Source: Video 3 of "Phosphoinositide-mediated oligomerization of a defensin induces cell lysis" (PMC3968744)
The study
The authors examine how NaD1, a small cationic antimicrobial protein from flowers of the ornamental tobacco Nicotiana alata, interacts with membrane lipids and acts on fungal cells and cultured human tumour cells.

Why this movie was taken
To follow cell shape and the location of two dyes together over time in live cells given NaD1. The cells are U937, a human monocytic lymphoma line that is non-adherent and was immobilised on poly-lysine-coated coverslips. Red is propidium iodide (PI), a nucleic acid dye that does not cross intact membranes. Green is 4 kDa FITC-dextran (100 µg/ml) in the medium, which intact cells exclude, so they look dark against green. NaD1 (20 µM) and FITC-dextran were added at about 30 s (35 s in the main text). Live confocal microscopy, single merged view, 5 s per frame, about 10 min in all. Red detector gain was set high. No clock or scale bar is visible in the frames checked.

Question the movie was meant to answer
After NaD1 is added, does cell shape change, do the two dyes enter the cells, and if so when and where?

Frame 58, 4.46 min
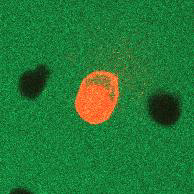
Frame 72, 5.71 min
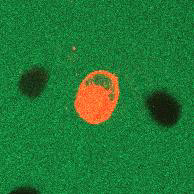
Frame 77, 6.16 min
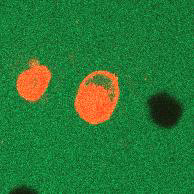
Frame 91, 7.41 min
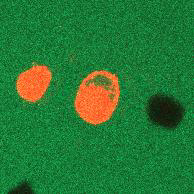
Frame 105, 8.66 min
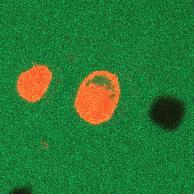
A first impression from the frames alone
Emptied bleb keeps a thick, stable PI-positive rim. Seen: from about 4.3 min the cap loses PI while a continuous bright rim remains around it, and the rim and enlarged outline barely change to 10 min. A membrane should not bind PI this way, and free cytoplasmic RNA had a route out. Inference: RNA or ribonucleoprotein may be trapped at membrane or cortex. Cationic NaD1 bridging RNA and anionic lipid into a complex is an untested possibility that could also stiffen the shell. Alternatives are remaining cytoplasm or endoplasmic reticulum squeezed to the edge, curved shell above and below focus, and saturation at high gain.

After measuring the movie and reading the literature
Lysed cell keeps a dye-stained outer shell
In one lymphoma cell that burst under a plant defensin, most dye-stained material left the swollen space beside the nucleus, but a bright shell roughly 2 micrometres wide stayed at its edge for over five minutes; leftover cytoplasm seen with a saturated detector is the likeliest, untested, cause.

This is one cell, and the material in its rim was not tested. No RNA, ER or membrane marker, RNase step, low-gain image or z-stack exists for it.

When the central U937 cell is permeabilised, propidium iodide (PI) fills the growing bleb and then the cytoplasm around a dark nucleus. By frames 52-53 most of the cap is at the top of the display range. Stained material streams out at the upper right and the cap clears between frames 54 and 68. A bright continuous band does remain. Cap red falls from 247 to 77 while the band reads 239-246, and the outline gains only 3% in area from frame 58. The left cell, also permeabilised, shows no cleared cap, so the count is 1 of 2.

Two parts of the description need correcting. A third to a half of the band's pixels are clipped, so constant brightness is not a measurement. And the band creeps inward, with red at 4 px depth rising from 168 to 208, while the cap regains signal, 77 to 108. The cap was never empty of PI.

The zone from 2 px depth was near ceiling before the interior cleared, so the band mostly looks like what failed to leave. Against that, the edge moved outward until about frame 60, red at 1 px depth dipped and recovered at frames 54-55, and clipping could hide build-up. The band joins stained cytoplasm round the nucleus, and two other U937 images keep a PI-positive cytoplasmic layer in the cell body, though not in the bleb. Retained cytoplasm at raised gain is the simplest account, at about 0.6. True width is open: a 4-5 px layer fits well, but a thin line far above range also fits if blur is 1.6-2 px. Dextran shows no exclusion in the band, which argues against dense cytoplasm.

A general defensin-RNA-lipid shell predicts PI rims wherever NaD1 lines a bleb. In Fig 9B labelled NaD1 rings a U937 bleb, yet PI is a faint even disc. None of 4 blebs profiled in videos 2 and 7 has a PI rim, nor do PC3 blebs with the same dyes and dose. These differ in gain, dose or cell type, so the idea is unlikely, not excluded. Stiffening is not needed, as NaD1 blebs generally do not retract.

Fig 8B prints this cell's ring at 06:10; the passages read do not discuss it. No match was found in searches, and 0 of 5 other movies repeats it. Interest is low.

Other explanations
(a) A thinner layer widened by blur plus clipping (about 0.25 as main cause, and a likely contributor): a near-zero-width line fits about as well as a slab at blur sigma 1.6-2.0 px and 10-16 times over range (best thin v slab rms: 12.6 v 10.9 at sigma 1.6, frames 64-74; 10.7 v 9.5 at sigma 2.0, frames 110-120). At sigma 1.0-1.3 a 4-5 px slab near clip level fits clearly better (8.4-12.2 v 17-30). Optical blur is unknown; intact-cell green edges give sigma 2.45 px including cell curvature, so the fit cannot settle width. (b) NaD1 cross-linking RNA to anionic lipid into a stiff shell (about 0.05): BODIPY-NaD1 rings a U937 bleb but PI in that bleb is a faint even disc by eye (Fig 9B); in video 2 PKH67 peaks weakly at the edge (38 to 44) while PI falls (28 to 20). Those cells got 10 uM at lower red gain, and inward thickening and the frame 54-55 recovery do not count against it, so it is unlikely, not excluded. (c) Pure artefact or splice (about 0.03): background, outline and neighbours are continuous. (d) Shell above/below focus (about 0.07 as main cause): may add to width and cap haze; not testable in one plane. A stable outline needs no stiff shell: the paper reports that NaD1 blebs did not retract over 20 min.

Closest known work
Nearest opened: PMC3968744 (the source), which prints this cell's ring in Fig 8B and reports content expulsion and persistent blebs; left as new is only the measured clearing, clipping and slow inward thickening in one cell. PMC5253418 (opened, passages): NaD1 primary necrosis with large static blebs and dextran entry; no PI-positive rim in passages read. Not opened, search text only: PMC4811302 (human beta-defensin 3, PI(4,5)P2, tumour cell permeabilisation) and PMC5386563 (review of defensin-lipid lysis). Searches for PI-stained cytoplasmic RNA, rims or ghosts and retained ER/ribosomes gave no match; that PI binds RNA is established knowledge, not a search result.

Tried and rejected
Splice or repeated frames: no sign. Rim as new recruitment only: not needed, since the zone from 2 px depth was near ceiling before the interior cleared, but clipping means added recruitment is not excluded. Rim as solid, dextran-excluding cytoplasm: no green dip, though edge fringes limit the test. PI-positive rim as a general NaD1 bleb feature: not found in 4 blebs profiled (videos 2 and 7); the method does find the weak PKH67 rim in video 2. One video 7 bleb was not perfectly even (135 at centre to 162 at frame 130, 143 to 171 at frame 150, then 178 to 170 at frame 180), with its centre placed by eye and no narrow edge band. First width fit included the saturated nucleus and was uninformative; redone. Stiffening by a complex: no mechanical evidence.

